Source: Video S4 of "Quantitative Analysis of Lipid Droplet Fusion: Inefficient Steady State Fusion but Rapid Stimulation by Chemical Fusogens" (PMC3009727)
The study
The authors use live light microscopy of fibroblasts and adipocytes to ask how lipid droplets, which store neutral lipid inside a single phospholipid layer, behave and interact under normal growth conditions and after various drugs.

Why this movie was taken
It shows one drug from their screen on 3T3-L1 adipocytes (mouse cell line, differentiated in culture), which contain large lipid droplets, typically 5-10 µm across, near the nucleus. The cells are treated with 50 µM SR 59230A, a β3-adrenergic receptor antagonist. Single-panel brightfield, no fluorescent marker. Methods say reagents were added before imaging; the exact delay before 0 min is not given. The printed clock runs from 0 to 45 min over 91 frames, about 30 s per frame; the caption instead says 1 frame per 10 s, so the interval is uncertain. Scale bar 20 µm. Any circles drawn on frames are the authors' annotations.

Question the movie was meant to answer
Do the number, size, shape or arrangement of the lipid droplets, or the shape of the cells, change during treatment, and if so when and how?

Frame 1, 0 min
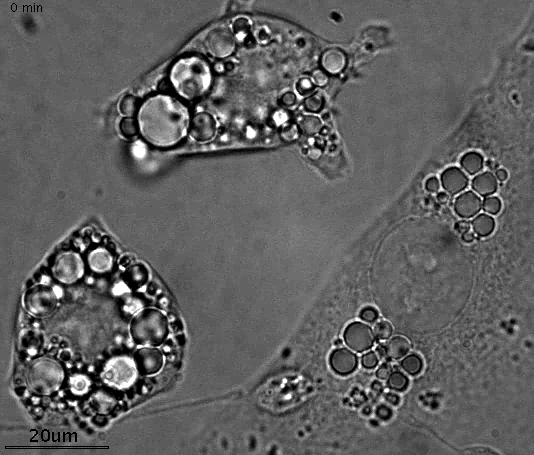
These are 3T3-L1 adipocytes, fat-storing cells that pack triglyceride and sterol ester into droplets, each coated by one phospholipid layer and proteins such as perilipin. From other work, β-adrenergic signalling raises cAMP and activates PKA, which opens that coat to lipases. SR 59230A should oppose such signalling through the β3 receptor, but at 50 µM it may also act elsewhere, perhaps directly on membranes as an amphiphilic amine. The experiment probes whether droplets keep their identity: lipolysis should shrink them gradually, whereas fusion should turn two into one with their combined volume.

At clock 0, already in drug for an unknown time, the cells hold many separate droplets. The broad, flat cell keeps two clusters of droplets, up to about 6 µm wide, on either side of its large, clearly outlined nucleus; they press together with distinct boundaries, so contact alone has not merged them. The two more compact, probably thicker cells carry larger droplets, up to about 12 µm in the upper cell and 9 µm in the angular one, among many small ones. In the angular cell they ring a central clearer region, probably the nucleus. Oil refracts more than cytoplasm, so bright or dark interiors probably reflect focal height, not composition. The cells remain spread, with intact edges and processes.

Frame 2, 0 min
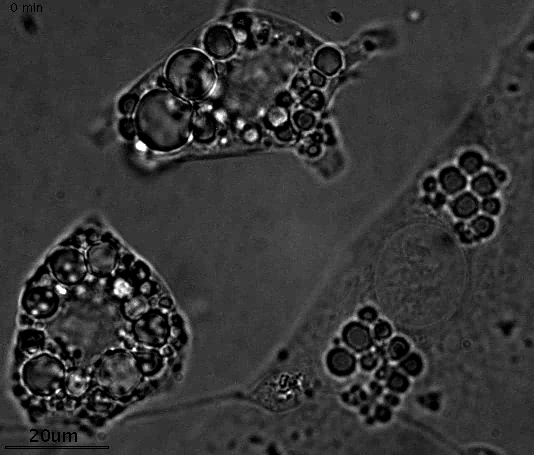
The droplets have kept their identities within this first minute of the clock. I can match each large droplet in all three cells one for one, and none has merged or disappeared. The simultaneous switch from bright to dark interiors supports the earlier reading that this reflects focal height, since separate cells would hardly remodel their lipid together. The same refocusing probably explains why some droplets in the two thicker cells look wider, including one at the lower edge of the angular cell's ring. That droplet's neighbours are still there, so it has not visibly absorbed one, and lipid synthesis would be far too slow. The flat cell's narrower nuclear outline is probably another optical section rather than shrinkage.

In that cell, droplets still touch across distinct boundaries, so their surface layers are holding the oil apart for now. All three cells remain spread, with no clear retraction. A drug effect, if one is coming, is not yet visible.

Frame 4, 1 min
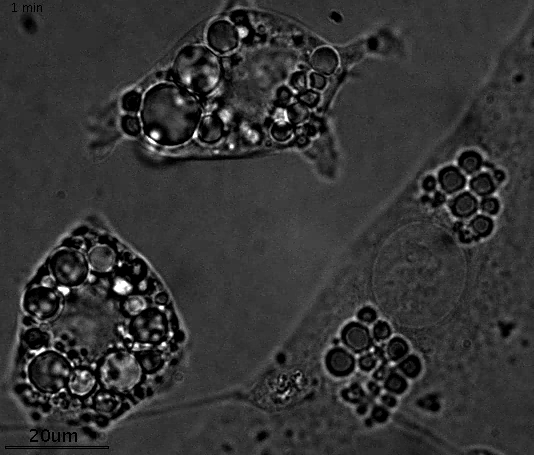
The two thicker cells are beginning to draw their contents inward, while the flat cell holds still. In the upper cell, the two largest droplets and their small neighbours have moved about 1.5 µm toward the nuclear region, and droplets on the opposite side have also moved inward and packed closer. Several droplets at the margins of the angular cell likewise sit about 1 µm further in. Because the flat cell's clusters barely move, this is not stage drift. The upper cell's blunt lower process has also narrowed, so its cortex and cytoskeleton are probably contracting or losing tension at adhesions. Ordinary motility could do the same, and without an untreated comparison this cannot be assigned to SR 59230A.

I see no secure fusion. The upper cell's packed side is the hardest to read: one small droplet looks wider while the bright one beside it looks smaller, but overlap and focal height could explain both. The large droplets press together with separate outlines, so crowding alone is not merging them.

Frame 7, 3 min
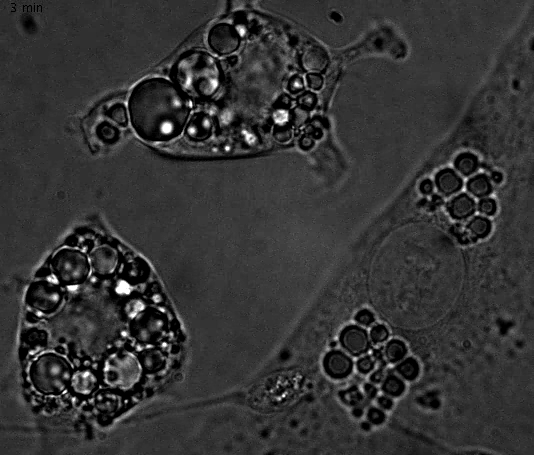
The upper cell is now pushing out rather than pulling in. Its end beside the largest droplet spreads a thin, probably actin-driven lamella, whose edge has partly drawn back or folded by 3 min. Two small droplets move about 4-5 µm outward into it, one starting first, and the largest then follows by about 2 µm. Cytoplasmic flow or cytoskeletal pulling could carry them. The small droplet wedged against the large one is now angular, so local crowding is probably deforming it, yet its boundary remains. The opposite process gains a broader tip and the lower one flattens. My earlier reading of contraction therefore does not hold: this looks like shifting protrusion and retraction, whether or not the drug contributes.

The angular cell does draw in its lower corner by about 2 µm, crowding small droplets there, while the flat cell stays nearly still. The large droplets can still be matched individually, with no secure fusion or shrinkage.

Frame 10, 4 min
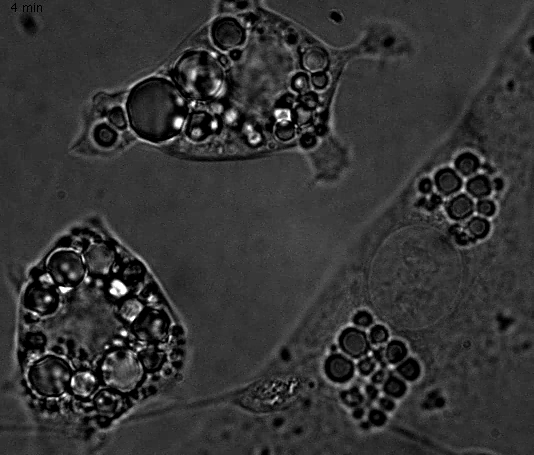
The upper cell keeps remodelling its margin, so protrusion still looks like the main activity. The thin lamella beyond its largest droplet rounds up, spreads again, and by 4 min is angular, drawn into a pointed corner with an inward-curving edge between anchor-like points. Actin assembly probably pushes it out, while tension between adhesions shapes it. The far process fans out at its tip and the lower one turns broad and blunt. The two small droplets stay in the lamella, so their outward move has lasted. Another droplet, on the cell's upper side, shifts about 1 µm outward.

The angular cell also spreads slightly on both sides, partly undoing its earlier drawing-in. One droplet low in its ring looks a little wider and a dark spot over it fades, but overlap or focus could explain both. Small droplets crowded on the upper cell's packed side are now harder to count, again without proof of fusion. The flat cell's clusters keep their arrangement, giving no clear drug effect on its droplets yet.

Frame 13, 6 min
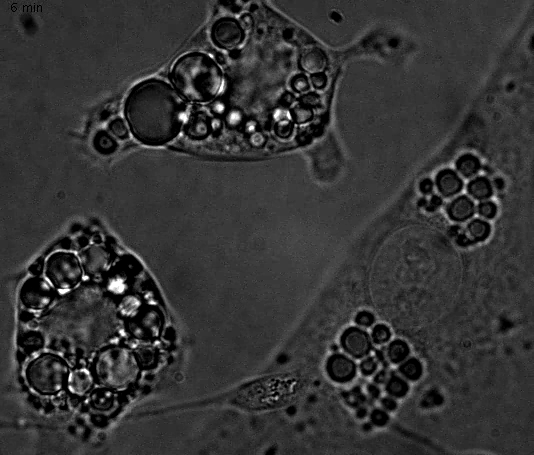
The upper cell keeps redistributing its margin and small droplets. The pointed lamella beyond its largest droplet rounds off, then frays into fine strands by 6 min, probably as the thin sheet draws back and leaves membrane tethered at adhesions; ruffling is an alternative. The two droplets there stay in place along the cell's length but slide sideways by about 1-1.5 µm, and a third, smaller one becomes visible beside them, having moved in or come into focus. The lower process briefly sharpens, then ends narrower and blunt.

The angular cell draws its flank facing the flat cell inward, and its large droplets shift about 0.5-1 µm the same way as a group. Its small droplets instead spread toward the apex and lower corner, perhaps squeezed there by contraction or carried by cytoplasmic flow.

I see no secure fusion. In the upper cell, a bright clump below the nuclear region even resolves into two droplets, showing how overlap can mimic merging. The flat cell's clusters remain unchanged.

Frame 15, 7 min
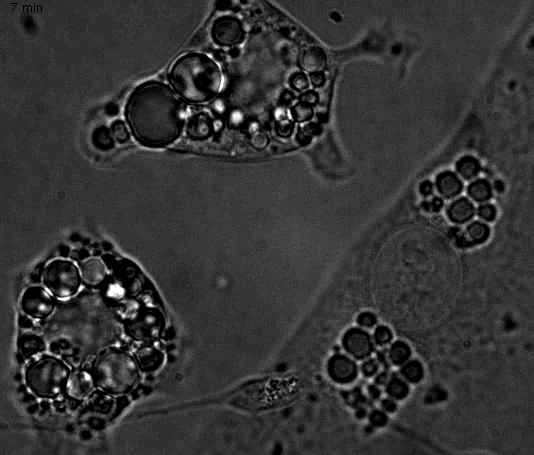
The angular cell now pulls in its apex, reversing the earlier spread of small droplets toward it. The apical margin draws back by about 2 µm, and the two large droplets nearest it follow inward by about 1.5 µm while those at the opposite end barely move, so this is local retraction, probably cortical contraction or loss of adhesion. A droplet on the flank facing the flat cell regains a rounder outline, perhaps as crowding eases, though focus contributes.

In the upper cell, the frayed end has become a smooth, rounded lamella, so the strands did not mark lasting withdrawal. Its two droplets swing into line with the cell's axis as the third separates from them, consistent with cytoskeletal or cytoplasmic forces. The far process grows a spike and the lower one splays a foot.

A small ring beside the upper cell's apical droplet is no longer visible. Fusion would widen the larger one too little to detect, so displacement or defocus remains equally possible. The flat cell keeps its clusters.

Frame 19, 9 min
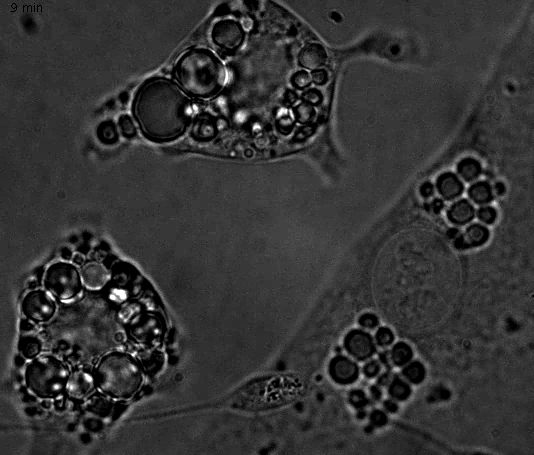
The upper cell is drawing its lamella-bearing end back toward its body. The smooth, rounded sheet becomes ragged and narrower as its two larger droplets, the largest droplet behind them and that droplet's big neighbour all shift about 1 µm inward. Cortical contraction or weakened adhesion could move this chain together while its boundaries stay intact. The third small droplet instead moves along the largest one's flank, and a fourth becomes visible behind it, so not everything is carried as one block. The lower process narrows to a point, whereas the far process loses its spike and rounds out, again indicating local remodelling.

A small ring is visible again beside the apical droplet, which weakens the fusion option raised earlier; if it is the same droplet, it was only displaced or defocused. Another ring appears near the lower margin, more likely moved or refocused than newly formed.

In the angular cell, the apical large droplets shift slightly further inward, while small ones occupy the space behind them. The flat cell's clusters persist, with no secure fusion or shrinkage.

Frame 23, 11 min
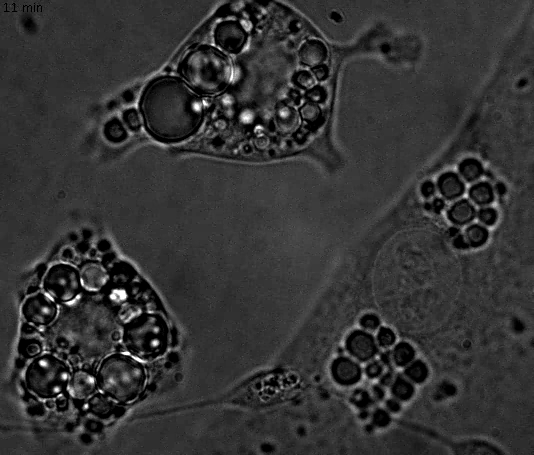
Droplets are now merging, the first change I would read as fusion rather than crowding. In the angular cell, a droplet on the flank facing the flat cell goes abruptly from about 7.5 to 9 µm and becomes round, while its squeezed neighbour, showing about 6 by 4 µm, disappears. That gain needs roughly the volume of a 6 µm droplet, so part of the neighbour was probably hidden, or an overlapped droplet joined too. In the upper cell, a droplet on the packed side suddenly becomes wider and rounder. Within the next 30 s the angular droplet pressed against the largest one vanishes. The largest droplet fills out there and its centre jumps about 0.9 µm toward the lost partner. The merger should widen it only about 0.2 µm, too little to prove from width alone, but the jump makes fusion likely.

Loss within about 30 s by the clock fits opening of the touching phospholipid layers, with surface tension rounding the pooled oil. Lipolysis or gradual lipid transfer should be slower. SR 59230A may destabilise these layers by inserting into them, but that remains a guess. The flat cell's tightly touching droplets stay separate, so contact is still not sufficient.

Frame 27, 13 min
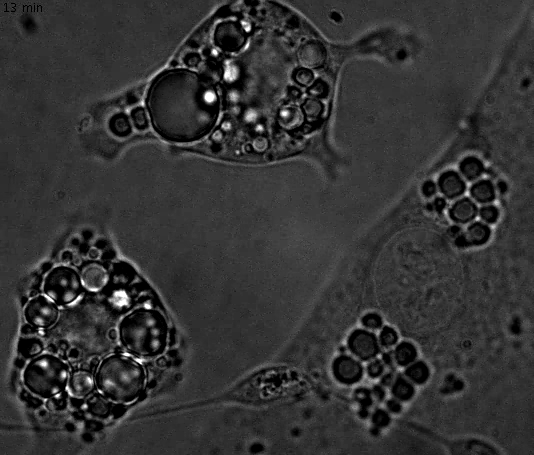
The upper cell's two largest droplets fuse, the clearest merger so far. Droplets about 12.9 and 9.6 µm wide, still bounded separately in one frame, are a single round droplet about 14.4 µm wide in the next, within 30 s by the clock at about 12 min. Their combined volume predicts almost exactly that width, so the oil was pooled rather than hydrolysed or hidden by overlap. Once the monolayers open, surface tension rounds the pool and removes about 20% of the interface; the fate of the surplus phospholipid is not visible. Small droplets now occupy the vacated space, and the two in the lamella shift inward by about 1 µm, the nearer staying pressed against the merged droplet.

In the angular cell, the flank droplet that grew earlier widens again, from about 9 to 9.7 µm, as the small bright one beside it vanishes, probably another fusion. The upper cell's packed side also loses a small droplet. Repeated mergers in both thicker cells fit destabilised surfaces, possibly drug-induced, yet the flat cell's touching droplets remain separate.

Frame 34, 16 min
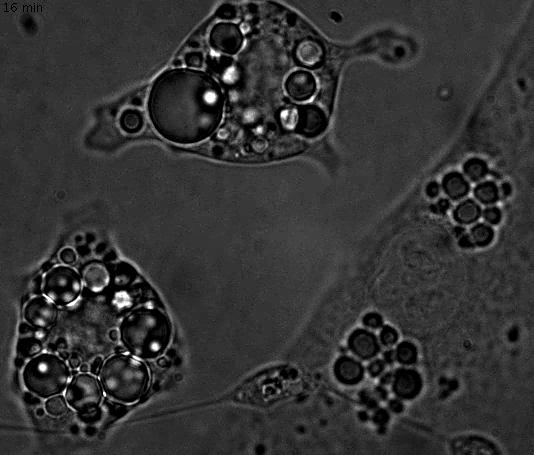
Fusion has now spread to all three cells, including the flat one, whose lower cluster loses a boundary: two squeezed droplets about 4.2 µm wide become a round one of nearly 6 µm. That is somewhat more than the pair's summed volume predicts, so their squeezed shapes hid some volume or a small neighbour joined. The flat cell's resistance was therefore a delay rather than immunity, which strengthens the case for a general surface defect, possibly drug-induced, though most of its touching droplets still hold apart.

The upper cell leads this round. At about 14 min several droplets on its packed side collapse into a larger dark one. In the next 30 s by the clock, the small group above pools into a single round droplet and, at the opposite end of the cell, the two lamella droplets become one of about 4.5 µm, close to pooled volume. It sits clear of the largest droplet it had pressed against, probably because rounding up drew the oil away. In the angular cell, at about 15 min, the droplet wedged between the two lower large ones abruptly widens from about 5.5 to 7 µm as a dark neighbour vanishes; more than one may have joined.

The cells stay spread, with modest edge remodelling, so general rounding is not driving these mergers.

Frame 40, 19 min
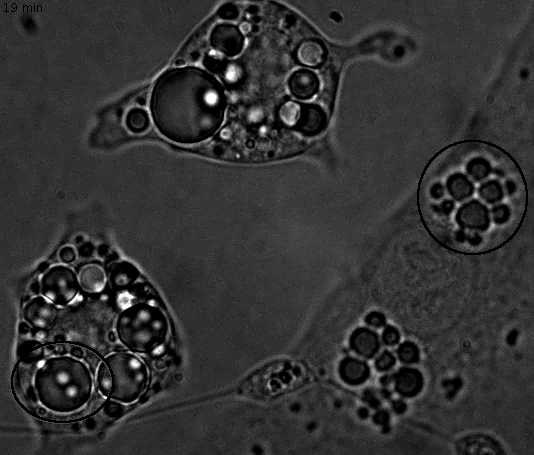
Fusion continues in all three cells, and in the angular cell it now proceeds as a cascade. Around 18 min the droplet wedged between the two lower large ones widens from about 7.4 to 7.9 µm, probably by absorbing a dark neighbour. By 19 min, within one frame, it and the roughly 8.6 µm droplet on its outer side have become one round droplet of about 10.9 µm. That is slightly above their pooled volume, and the small bright droplet below them also disappears, so it probably joined too.

The flat cell's upper cluster loses a boundary at about 17 min. The resulting droplet, about 6 µm, stays polygonal for the next two minutes, probably because tightly packed neighbours keep it from rounding up. Two small droplets in the lower cluster probably join too.

In the upper cell, a small angular droplet beside the largest one disappears, but its recipient is unclear. Cell outlines hardly change, so the activity is at droplet surfaces.

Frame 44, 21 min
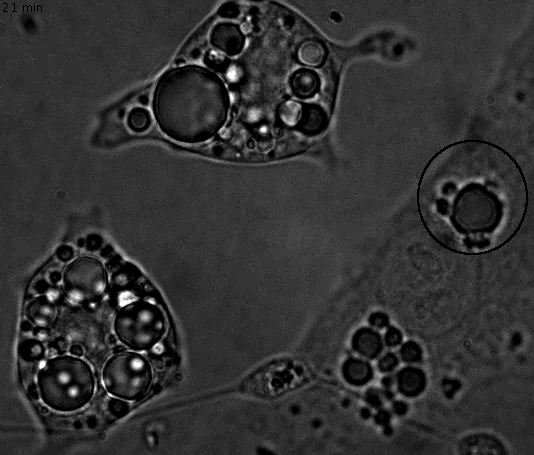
The flat cell's upper cluster collapses in a cascade, pooling most of its oil into one droplet within about 1.5 min by the clock. First its upper and right-hand droplets merge, apparently taking in a small outer one; next the polygonal droplet gains its small side neighbour; then the three remaining large droplets, about 7.3, 6.8 and 5.4 µm, become one about 10 µm wide, close to their summed volume. A few peripheral droplets survive. Each merger may pull and reshape neighbouring contacts, helping the next monolayer open. The lower cluster, in the same cytoplasm, stays intact, so a cell-wide weakening, if present, still needs a local, chance trigger.

The angular cell's two adjacent apical large droplets also join abruptly, giving one about 8.5-9 µm wide, near their pooled volume, while its lower pair stays separate.

In the upper cell, the bright spots over the largest droplet disappear; small overlying droplets may have fused into it or moved. Its other large droplets and all three cell outlines barely change.

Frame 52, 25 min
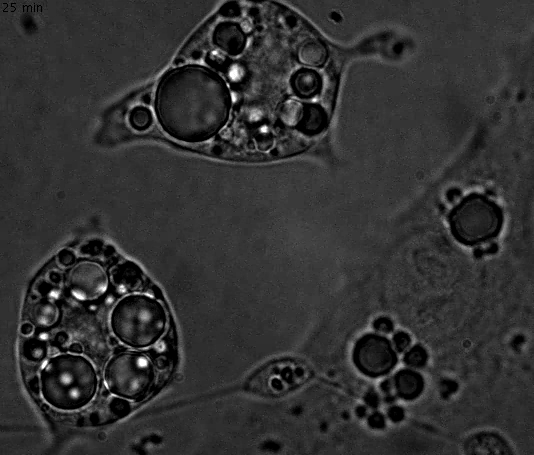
The flat cell's lower cluster, intact through the last cascade, now opens too. Within one frame interval at about 22 min, its two largest droplets, each about 6 µm wide, become one of about 8.6 µm. That clearly exceeds their pooled volume, which predicts about 7.6 µm. The small droplet between them is gone in the same step, so it probably joined, and another hidden beneath may have too. Smaller droplets at the far end also appear fewer and rounder.

By 25 min the angular cell's droplet facing the flat cell jumps from about 9.6 to 10.4 µm as the bright neighbour capping it vanishes. The gain suggests that neighbour was larger than its visible part or that others joined. In the small spindle-shaped body, tiny droplets have coarsened into a few distinct ones, probably by fusion as well.

The flat cell's upper product stays faceted although few neighbours remain. Crowding alone may therefore not explain such shapes; satellite droplets, a cytoskeletal cage or a stiff surface could contribute. The upper cell's large droplets hold steady.

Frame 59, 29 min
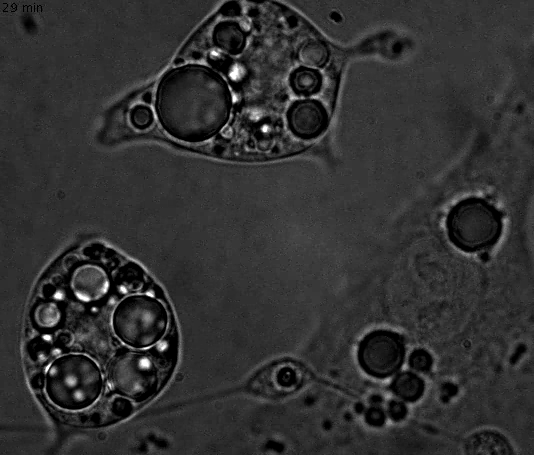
Coarsening continues in all three cells and the small spindle-shaped body, now mostly as larger droplets taking up small neighbours. In the flat cell's lower cluster, the roughly 8.6 µm droplet loses one neighbour around 26 min and another by 28 min, and reaches about 9.3 µm, roughly their pooled volume. Its upper droplet also loses most satellites by 28-29 min and becomes rounder. That favours satellites as one cause of its earlier faceting, though traces of corners remain.

In the upper cell, whose packed side had held steady, two touching droplets of about 6.4 µm become one of about 8 µm within one frame around 26 min, matching their pooled volume. The spindle-shaped body's droplets collapse stepwise into a single round one by 29 min. In the angular cell, a small marginal droplet vanishes as its neighbour rounds up, probably by fusion.

The angular cell's largest droplets still touch without joining, so monolayer opening remains local and irregular. Its outline is changing too: the corners have smoothed, leaving an egg shape with a faint apex by 29 min, probably through retraction of the margin. The flat cell stays spread.

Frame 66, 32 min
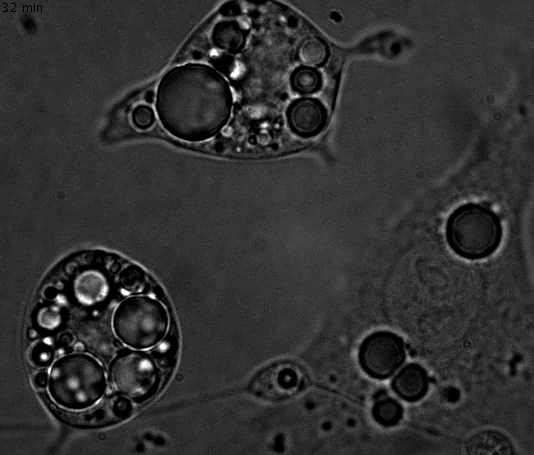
The flat cell's lower cluster is still coarsening by fusion, and its droplets are becoming fewer and rounder. At about 29 min two small droplets at the far end become one within a frame. Around 31 min the roughly 4.7 µm droplet beside the larger ones vanishes as its 6.4 µm neighbour widens to about 7.4 µm, close to their pooled volume. A nearby clump also becomes one round droplet. The upper droplet loses its last obvious dark satellite at about 32 min, and its corners smooth out almost at once. This further supports satellites, rather than a stiff surface, as the main cause of its faceting.

The egg-shaped angular cell loses its remaining apex: the margin there draws in by nearly 3 µm, most of it in about 1.5 min around 31-32 min, and the nearest large droplet follows by about 0.6 µm. Cortical contraction or weakened adhesion probably drives this, long after fusion began. A flank clump there probably fuses too, but the largest droplets, though crowded, stay separate. The upper cell's large droplets hold steady.

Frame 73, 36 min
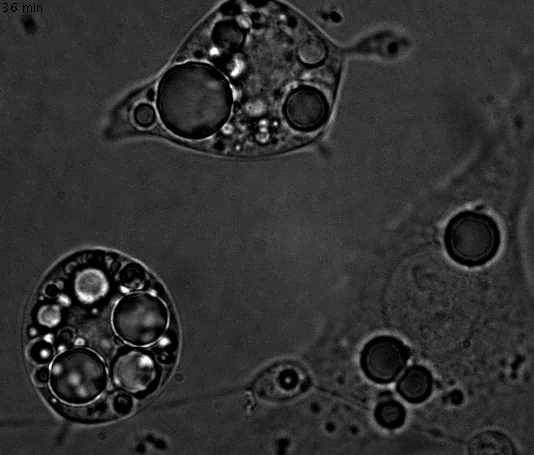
The upper cell's packed side gives another clean fusion. At about 33 min, within one frame, its roughly 6.2 and 8 µm neighbours become one round droplet of about 9 µm, matching their pooled volume. The product settles between their old positions, nearer the larger one, so the oil pooled without a long haul. This leaves a gap to the remaining droplet above, and losing contact in this way may slow further fusion by removing partners.

The angular cell keeps rounding, now from its lower end: that margin draws in by about 0.7 µm, the lower-left large droplet follows by about 1 µm, and the process below it fades and shortens. Continued contraction or loss of adhesion is likely. Its large droplets press together yet stay separate, so squeezing is still not sufficient.

The flat cell's droplets shift by about 1-1.4 µm without merging, perhaps with slow cytoplasmic movement. In its lower cluster the two largest stay in contact, and a third sits against them through a small droplet. Fusion is therefore sparser as droplets become fewer.

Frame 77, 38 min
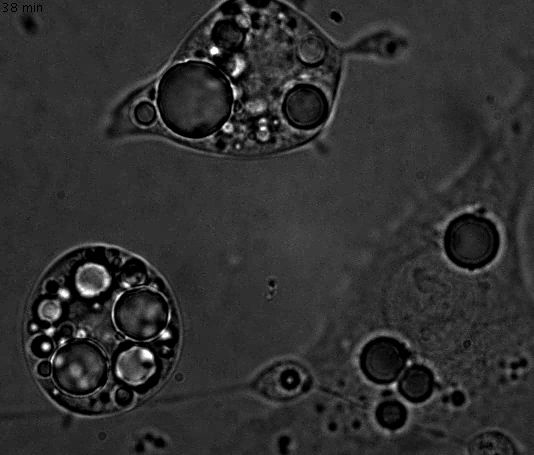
No droplets visibly fuse in this interval, and the main activity is the angular cell's continued rounding. Its lower margin draws in steadily by about 1.4 µm, and the lower-left large droplet follows by a similar distance. The opposite margin moves outward by only about 0.6 µm, so the cell shortens by nearly 1 µm while its contents shift toward the apex. The stub of its lower process shortens again. Because the upper cell stays in place, this is cell movement; cortical contraction or detachment at the lower end probably drives it. The large droplets are carried along and press together with their outlines intact, which further supports the view that squeezing alone does not open their surface layers.

The flat cell's upper droplet drifts about 0.6 µm toward the nucleus, but its lower trio barely moves and remains separate. The upper cell also keeps its large droplets. Steady diameters give no sign of rapid lipolysis. The lull may reflect fewer favourable contacts, though fusion is too irregular to call finished.

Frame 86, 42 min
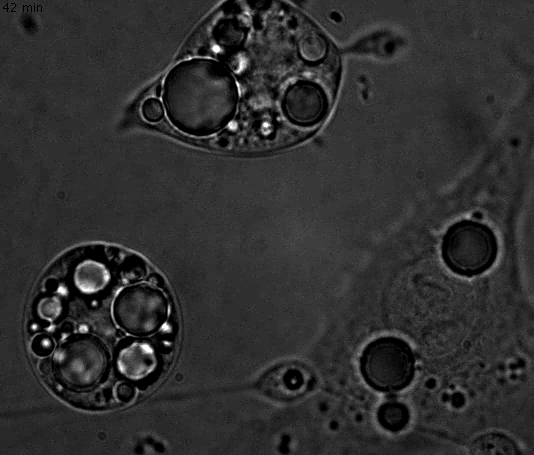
The flat cell's lower cluster breaks the lull: its two largest droplets, in contact since at least 36 min, fuse at about 42 min. Droplets roughly 9.3 and 7.4 µm wide are still separate in one frame and a single round droplet of about 10.9 µm in the next, close to their pooled volume. Having stayed pressed together for several minutes, their monolayers probably opened through a rare local failure rather than on contact. The third droplet, about 6 µm, remains beside the product with a small droplet between them, so one opening need not start a cascade. A small satellite once hard against the pair is now left standing clear.

The upper cell withdraws its lamella-bearing tip by about 2 µm, mostly after 41 min. Its lamella droplet follows inward by about 1.6 µm and its largest droplet by about 1.2 µm, without joining. Contraction or weakened adhesion probably pulls them.

The angular cell keeps rounding as its lower margin draws in by another 1 µm. Its large droplets still hold apart, so fusion continues, but infrequently.

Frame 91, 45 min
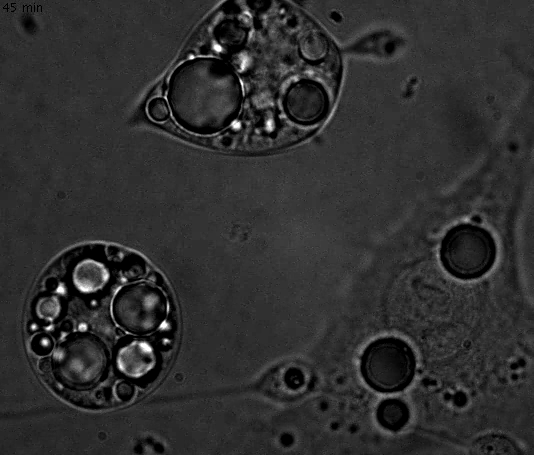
Fusion is still going at the end of the clock, now mostly among small droplets. Below the spindle-shaped body, near the flat cell's thin margin, a short string of tiny droplets becomes one round droplet of about 2.6 µm within one frame at about 43 min. In the lower cluster, the small droplet bridging the new 10.9 µm droplet and its 6 µm partner disappears at about 44 min. It may have fused into one of them, too small an addition to show, or slipped out of view. The two large droplets are left a clear gap apart, which removes their chance to merge. A group of tiny droplets at the flat cell's far end fades gradually, more like movement out of focus than fusion. The angular cell's large droplets hold apart.

The upper cell keeps pulling in its tip by another 2 µm or so; its lamella droplet rides inward by about 1.2 µm and its largest by about 0.8 µm, in contact but unfused. The angular cell's rounding has nearly stopped.

Across the movie, droplets become fewer, larger and rounder, chiefly by abrupt pooling after about 10 min. This fits weakened surface layers, but without an untreated comparison here, SR 59230A remains only the probable cause.

